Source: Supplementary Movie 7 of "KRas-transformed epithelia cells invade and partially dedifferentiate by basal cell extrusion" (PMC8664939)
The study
The authors express the oncogene KRasV12 in scattered cells of the outer epidermal layer of transparent zebrafish embryos, using the krt4 (keratin 4) promoter, and follow the fate of these cells by live imaging and staining.

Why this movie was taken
It follows individual EGFP-KRasV12 cells over time with a nuclear label. Three panels show the same field. Left, grey: EGFP-KRasV12, marking the oncogene-expressing cells. Middle, grey: H2B-RFP/Utr-mCherry, a histone label for nuclei/DNA and a utrophin-based label for filamentous actin, shown together in one channel, so the two cannot be told apart by colour. Right: merge, EGFP green and the red-fluorescent labels magenta. The printed clock runs from -52.5 to 127.5 min over 25 frames, about 7.5 min apart; what time zero marks is not stated. No scale bar is visible. The exact EGFP-KRasV12 construct, p53 status, embryo age and body region are not stated for this movie.

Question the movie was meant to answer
What happens to EGFP-KRasV12 cells and their nuclei over about three hours?

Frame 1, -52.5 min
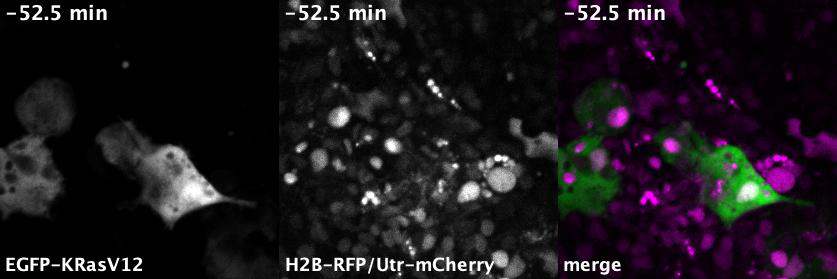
The zebrafish embryo's epidermis is a two-layered sheet: flat, tightly joined krt4-positive periderm cells outside and basal cells beneath, resting on matrix. When cells crowd or die, neighbours normally squeeze them out apically with a contractile actomyosin ring, so the barrier stays sealed. KRasV12 is locked in its GTP-bound state and keeps growth and survival signalling on. In earlier work on cultured epithelia, it also shifted extrusion toward the basal side, which could leave live cells inside the tissue. This movie tests what such cells, and their nuclei, do over time.

At the start, several EGFP-KRasV12 cells already lack the polygonal outline of periderm cells held in a sheet. The brightest is angular and draws out into a long, thin process, suggesting a cell that is spreading or migrating, possibly already beneath the surface, though depth cannot be judged here. It has one compact, apparently intact H2B-labelled nucleus, with no sign of mitosis or fragmentation. Dark, vacuole-like spaces and small red-fluorescent inclusions lie in or over its cytoplasm; these could be endocytic compartments or engulfed debris. One dimmer cell is rounded, another is highly vacuolated. A large, unlabelled-for-EGFP rounded body with bright granules abuts the bright cell; its identity is uncertain.

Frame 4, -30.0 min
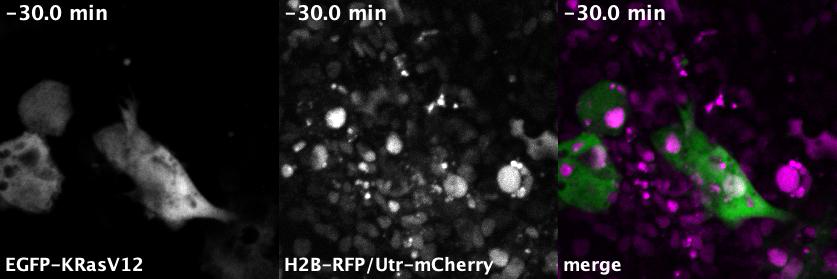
The brightest EGFP-KRasV12 cell is reshaping its cortex within minutes, as a motile cell does, rather than holding fixed junctions. It pushes out a second process at the end opposite the first, past its dimmer neighbour. This arm lengthens until about -37.5 min, then shortens and frays at its tip, while a side corner pulls in, leaving the cell more elongated. Such turnover probably reflects Ras-driven actin remodelling; the cell body has not clearly travelled.

Its nucleus moves back from the base of the first process toward the cell centre, becoming rounder, broader and paler in H2B. Swelling or early mitotic preparation could explain this, as could a change in focus, but there are no condensed chromosomes or fragments.

The large EGFP-negative body separates from this cell as its granules rearrange, so their contact was not stable engulfment. Nearby chains of puncta also shift and branch, perhaps inside wandering phagocytes. The other EGFP-KRasV12 cells change little.

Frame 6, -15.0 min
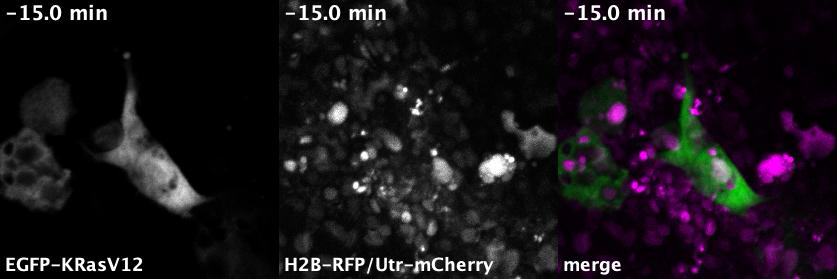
The brightest EGFP-KRasV12 cell is now polarising like a migrating cell. Its second process regrows from a frayed stub, through a blunt fan at -22.5 min, into a long, tapering arm, while the original process shrinks to a short point. The rear margin and nucleus shift the same way, suggesting actin-driven protrusion coupled to actomyosin contraction at the back. A side arm also forms, and the two arms cup a dim, rounded neighbour. This could be squeezing past it or early engulfment.

The nucleus becomes elongated and uneven but stays whole, probably deformed by the moving cell. This weakens the earlier idea of mitotic preparation.

The vacuolated EGFP-KRasV12 cell looks foamy, with thin strands of cytoplasm between larger vacuoles. In cultured cells, active Ras can drive macropinocytosis to lethal vacuolation (methuosis). However, this cell's nucleus drops out of view at the same time, and the rounded cell's EGFP and the dim neighbour's nucleus fade too, so the imaged plane has probably moved through these cells. The foam may be a different level of the same cell.

The EGFP-negative granular body has lost about a third of its area since the start and become brighter and less round, as an engulfed corpse compacting in a phagocyte might.

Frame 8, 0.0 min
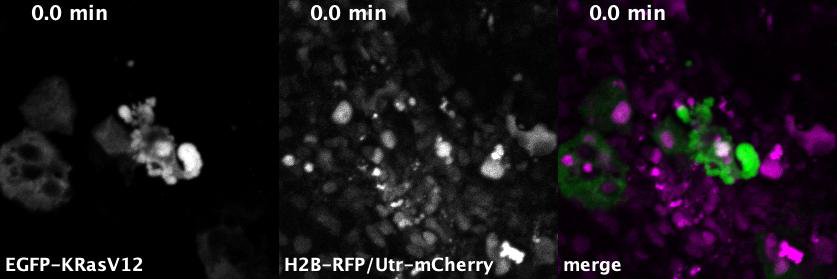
The brightest EGFP-KRasV12 cell breaks up abruptly, most likely by apoptosis. At -7.5 min it is still one spread cell, though its long arm has shortened and its nucleus looks brighter in both channels. By 0 min its arms have gone, and the cell is a cluster of blebs and fragments plus a bright, curved lobe. Its nucleus is now smaller, rounder and brighter in H2B, suggesting chromatin condensation, but it has not visibly fragmented. In other apoptotic cells, caspases activate ROCK1, and actomyosin contraction drives this kind of blebbing; mechanical rupture remains possible. Zero probably marks this collapse.

The earlier migration reading now needs caution, since that restless shape and nuclear deformation may have preceded death. The dim neighbour it cupped survives with its nucleus intact, so it was not engulfed. The vacuolated cell also persists, giving no support for lethal methuosis yet. The EGFP-negative granular body, possibly a phagocyte, now touches the bright lobe, but no uptake is seen.

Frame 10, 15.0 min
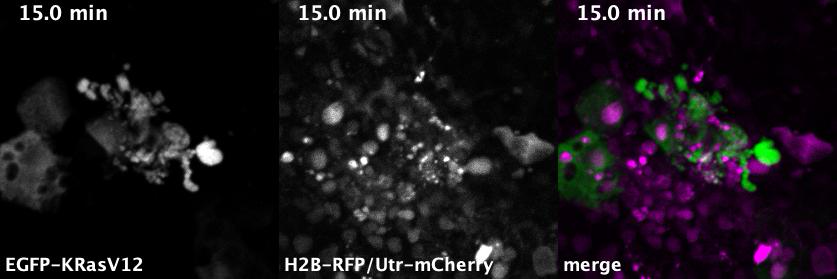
The dying EGFP-KRasV12 cell is now separating into pieces, which fits late apoptotic disassembly. Its brightest lobe appears detached at 7.5 min, though a beaded strand seems to link it to the rest by 15 min. Blebs form chains that spread outward, and a granular, dimmer remnant is left between them. In dying monocytes, beaded protrusions shed apoptotic bodies that exclude nuclear contents (PMC4490561), which would suit a lobe without H2B signal, but phagocytes tugging on debris could also scatter it.

The condensed nucleus moves to the cell's edge by 7.5 min and is gone as a compact body by 15 min. Red-fluorescent puncta in the debris roughly double, from 15 to 29, and about half overlap EGFP, while puncta in nearby tissue do not increase. This probably reflects nuclear fragmentation, although focus loss or granules brought in by another cell could contribute.

The EGFP-negative body is one source of such granules. They stretch from it into the debris as an arc at 7.5 min, and it then extends a tapered end the same way, like a phagocyte reaching for its meal, without visible uptake. The dim neighbour keeps its intact nucleus. The vacuolated cell shows fewer vacuoles as its pale, whole nucleus comes back into view, so depth may explain part of that change.

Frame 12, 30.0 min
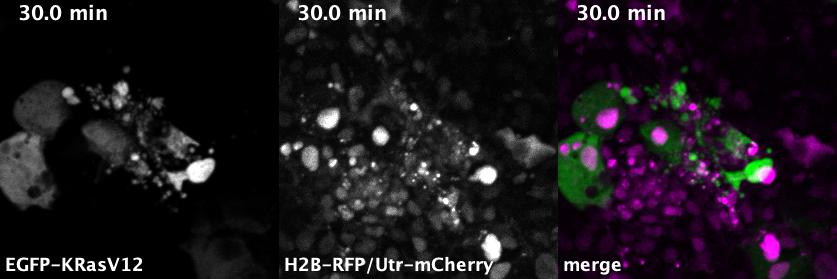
The collapsed EGFP-KRasV12 cell is resolving into finely dispersed debris and one coherent lobe, which the EGFP-negative granular body now overlaps, probably as a phagocyte starting on the largest piece. The granular remnant breaks into sparser puncta, as expected if apoptotic bodies are fragmenting or being cleared. The lobe instead draws in its beaded strand and keeps a short, branched stalk, suggesting that its cortex is still held together and perhaps contractile.

The body beside the lobe can be followed from 15 through 22.5 to 30 min: it stays in place and keeps its size, about as wide as a nucleus, while its overlap with the lobe grows. Because it lay outside the EGFP cell before the collapse, this H2B-bright body is probably not the dead cell's nucleus, unless one body replaced another between frames. Its red signal jumps by at least half between 22.5 and 30 min, whereas neighbouring nuclei brighten by only 10-20%, so focus explains part of the jump and compaction or added red material may explain the rest. No other compact nucleus reappears in the debris.

Red-fluorescent granules move out of the debris as a chain, possibly inside a phagocyte. The rounded and vacuolated cells regain EGFP together with their nuclei, which points to returning focus and argues against leakage.

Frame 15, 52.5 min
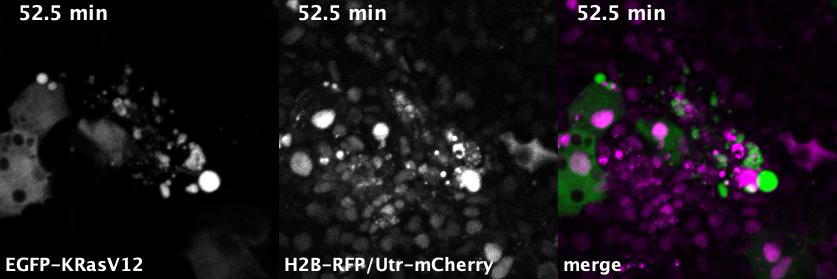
The largest EGFP-KRasV12 piece is rounding up as anucleate cytoplasm while the H2B-bright body works against it. The lobe loses its branched stalk and curves around the body at 37.5 min. The two lie mostly side by side by 45 min, and by 52.5 min the lobe is a smooth sphere with almost no red signal. Such rounding fits a membrane-bound fragment shaped by surface tension, no longer protruding.

A small EGFP lump still overlaps the H2B-bright body, which changes shape and gains a grainy flank. Since this body was next to the cell before it collapsed, a phagocyte handling or swallowing a fragment is the likeliest reading; the overlap could also be one object lying above the other, and no cell membrane is labelled to decide.

Nearby, bright red-fluorescent material forms a ring beside a granular EGFP cluster, possibly peripheral condensed chromatin or an actin-coated phagosome.

The dim neighbour keeps its nucleus. The vacuolated cell shows several round vacuoles with its nucleus in view, so it can carry vacuoles without dying so far.

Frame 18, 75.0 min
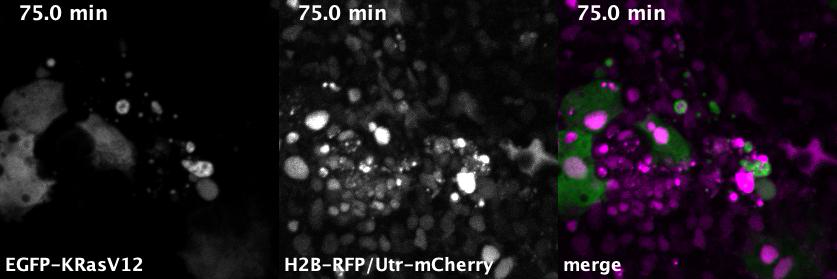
The remains of the collapsed EGFP-KRasV12 cell are now losing their contents and being tidied up. The smooth anucleate sphere keeps its size but falls from a saturated EGFP signal to just over half of that level by 60 min and less than a third by 75 min. EGFP loss without shrinkage fits a leaking membrane (secondary necrosis) or quenching in an acidifying phagosome. The rounded cell and the dim neighbour do not fade over the same minutes, so bleaching or a general focus change is unlikely.

Loose EGFP fragments become fewer, while a granular cluster rounds up, stretches, then settles against the H2B-bright body. These shape changes suggest a phagocyte carrying debris, but no uptake is seen. A smaller fragment now looks like a ring, as membrane-bound KRas or an emptied vesicle might.

The H2B-bright body stretches, then becomes compact without fragmenting, and at 60 min it overlaps the sphere again. It therefore stays in close contact with the sphere as EGFP is lost, as expected if both belong to one phagocyte.

The dim neighbour spreads and keeps its nucleus; a small red-fluorescent body beside it by 75 min could be debris or a nuclear bud.

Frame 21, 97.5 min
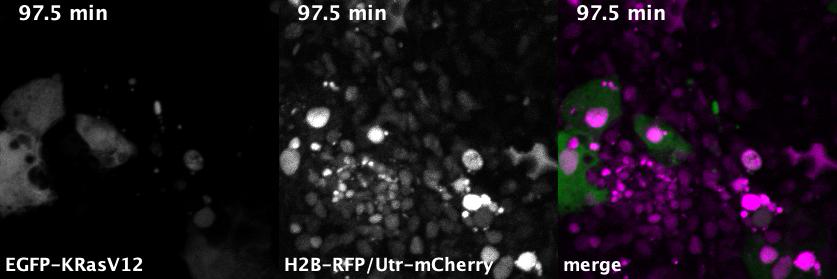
Debris from the collapsed EGFP-KRasV12 cell is probably being digested inside phagocytes. The granular EGFP cluster elongates past the anucleate sphere at 82.5 min and rounds up beside red-fluorescent granules by 90 min. By 97.5 min a similar body near that site has lost most of its EGFP but is about twice as bright in the red channel. The smaller ring also dims in EGFP and briefly looks redder before fading. EGFP is quenched by lysosomal acidity more readily than red proteins are (pKa 5.9 against 4.5 for mRFP; PMC4207750), and one isolated EGFP fragment keeps its signal throughout, so local acidification fits better than bleaching. Quenching alone cannot raise red signal, so merging with the granules or a focus change must contribute. In larval zebrafish, keratinocytes themselves clear most axon debris (PMC10110399), so the eaters need not be macrophages.

The H2B-bright body becomes lobed, and small satellites gather around the sphere. This body carried a cap of granules from the start, so several pieces held in one phagocyte is likelier than nuclear fragmentation. The intensely red-fluorescent cell that crossed the faint EGFP-KRasV12 cell near the field edge around 0-30 min returns, bends over that cell's nucleus and moves past, resembling a wandering phagocyte.

The dim neighbour keeps its nucleus but develops vacuoles; its red satellite shifts position, making a nuclear bud less likely. The vacuolated cell still persists.

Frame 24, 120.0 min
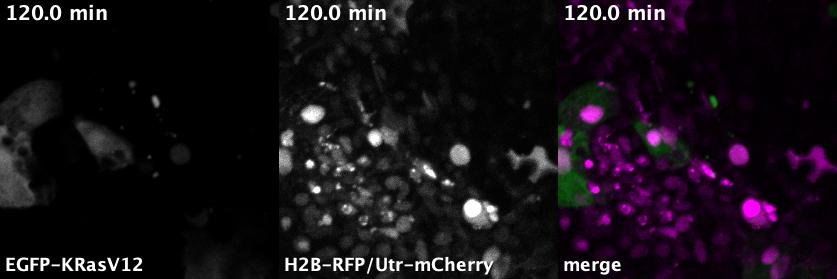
The remains of the collapsed EGFP-KRasV12 cell are being condensed and probably digested. The H2B-bright body changes from lobed to a smooth sphere by 105 min and stays that way, so the lobes were probably separate pieces lying against it. Because this body seems to be the one that lay beside the cell before it died, its compact, very bright signal fits older engulfed chromatin or a phagocyte's cargo better than the dead cell's own pyknotic nucleus.

The anucleate sphere nearly loses its EGFP, first narrowing to a crescent, while its red signal doubles between 97.5 and 105 min and fills it. Acidification could quench EGFP, but the red gain suggests fusion with red-rich debris or leakage from the neighbouring body, unless focus shifted. Satellites string outward by 112.5 min, then draw back in, perhaps pulled by a phagocyte.

Nearby, the granular ring-like body becomes smooth and EGFP-poor, as if its contents were mixing or degrading. An elongated granular body stretches and splits, origin unclear.

The dim neighbour keeps its nucleus. At 105-112.5 min red-fluorescent granules lie in EGFP-poor spaces over its cytoplasm, so it may have taken up debris, though they could lie above or below it. A paler body beside its nucleus at 120 min may belong to another cell. The vacuolated cell also persists.

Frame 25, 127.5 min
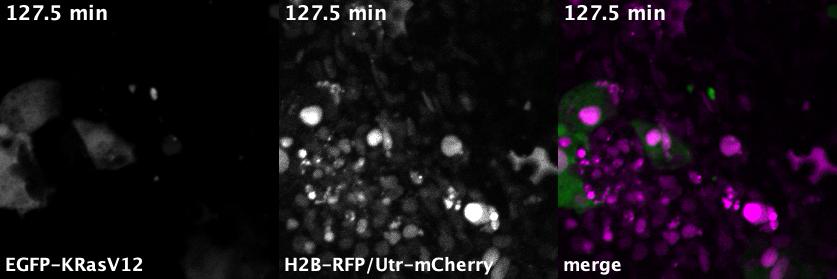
Scavenging around the dead EGFP-KRasV12 cell probably continues to the end. The elongated red-fluorescent body disappears from its earlier site, and a cluster of bright granules now sits beside the H2B-bright sphere. A phagocyte may have carried its cargo there, although one 7.5 min step cannot prove they are the same object. The sphere stays compact and smooth, while the neighbouring remnant of the EGFP cell keeps its red signal with almost no EGFP. The separate round body nearby also loses more EGFP and gains a small bump, consistent with continuing degradation, or with a focus change. One small isolated EGFP fragment still shines, so not all debris has been digested or quenched.

The dim neighbour keeps its intact nucleus and its vacuoles become less distinct. The paler body beside it narrows and brightens, perhaps the nucleus of a cell squeezing past. The vacuolated cell has drifted partly out of view and shows a large EGFP-free indentation at its margin, perhaps a vacuole that opened outward; it persists, but its nucleus is now cut by the field edge.

Over three hours, then, one KRasV12 cell collapsed while others survived. Apoptosis remains the likeliest cause, but without a caspase marker or depth view, neither that nor basal extrusion is established.

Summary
In zebrafish skin, krt4-driven KRasV12 keeps Ras signalling on in scattered cells that would normally stay joined in the outer sheet. Here the brightest EGFP-KRasV12 cell was already irregular and spread at -52.5 min, with one whole nucleus. Until -15 min it extended and withdrew arms and its nucleus deformed, probably through actomyosin remodelling, without clear net travel. Between -7.5 and 0 min it collapsed into blebs and a bright lobe while its nucleus shrank by about 40% and brightened, most likely apoptosis. By 15 min the compact nucleus was gone and red-fluorescent puncta in the debris had doubled, consistent with nuclear fragmentation. An EGFP-negative granular body, present beside the cell from the start, sent granules into the debris, overlapped the lobe by 30 min and stayed with it to the end, behaving like a phagocyte or its cargo. The lobe became a smooth anucleate sphere by 52.5 min and dimmed from 60 min. By 97.5 min most EGFP debris had faded while red-fluorescent bodies persisted, consistent with digestion. Dimmer EGFP-KRasV12 neighbours persisted.

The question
The movie answers partly. EGFP-KRasV12 cells have different fates: one breaks apart between -7.5 and 0 min, while the dim neighbour, the rounded cell and the vacuolated cell persist to 127.5 min, though the last is then partly out of view. The dying cell's nucleus is whole at -52.5 min, condensed at 0 and 7.5 min, and no longer recognisable at 15 min. The H2B-bright body beside the lobe from 30 min onward traces back to the EGFP-negative body, so it is probably not this nucleus; one 7.5 min step with a sudden brightening leaves some doubt. No EGFP-KRasV12 cell visibly divides. Apoptosis is likely but not proven. Cell borders are not resolved in the red channel, so an extrusion ring could have been missed, and the movie cannot show basal extrusion or invasion, or that KRasV12 caused the death.

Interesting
First, the anucleate sphere loses EGFP from 60 min, and its red signal doubles at 97.5-105 min, while an isolated EGFP fragment stays bright. This could mean local acidification inside phagosomes plus mixing with red-rich debris. Moderate confidence. The eater could be a macrophage or a keratinocyte, since larval keratinocytes clear axon debris (PMC10110399). Test with mpeg1-labelled macrophages, a keratinocyte phagosome marker and a pH-stable tag on KRasV12.

Second, the EGFP-negative body, about one and a half nuclei wide at the start, loses about two thirds of its area by 22.5 min, before and during its contact with the dying cell. It may be an earlier corpse being digested in a phagocyte that then takes another. Low to moderate confidence, because depth shifts alter apparent size. Test with z-stacks, a macrophage membrane label and earlier filming.

Third, the brightest EGFP-KRasV12 cell is the one that dies. High oncogene dose might be toxic, or its restless shape might reflect lost attachment before death. Low confidence, from one cell. Test by relating EGFP level to survival across many cells, with EGFP-only controls, a live caspase-3 reporter and z-stacks. The vacuolated cell's changing vacuoles are weaker evidence, since much of the change coincides with a shift in focus.

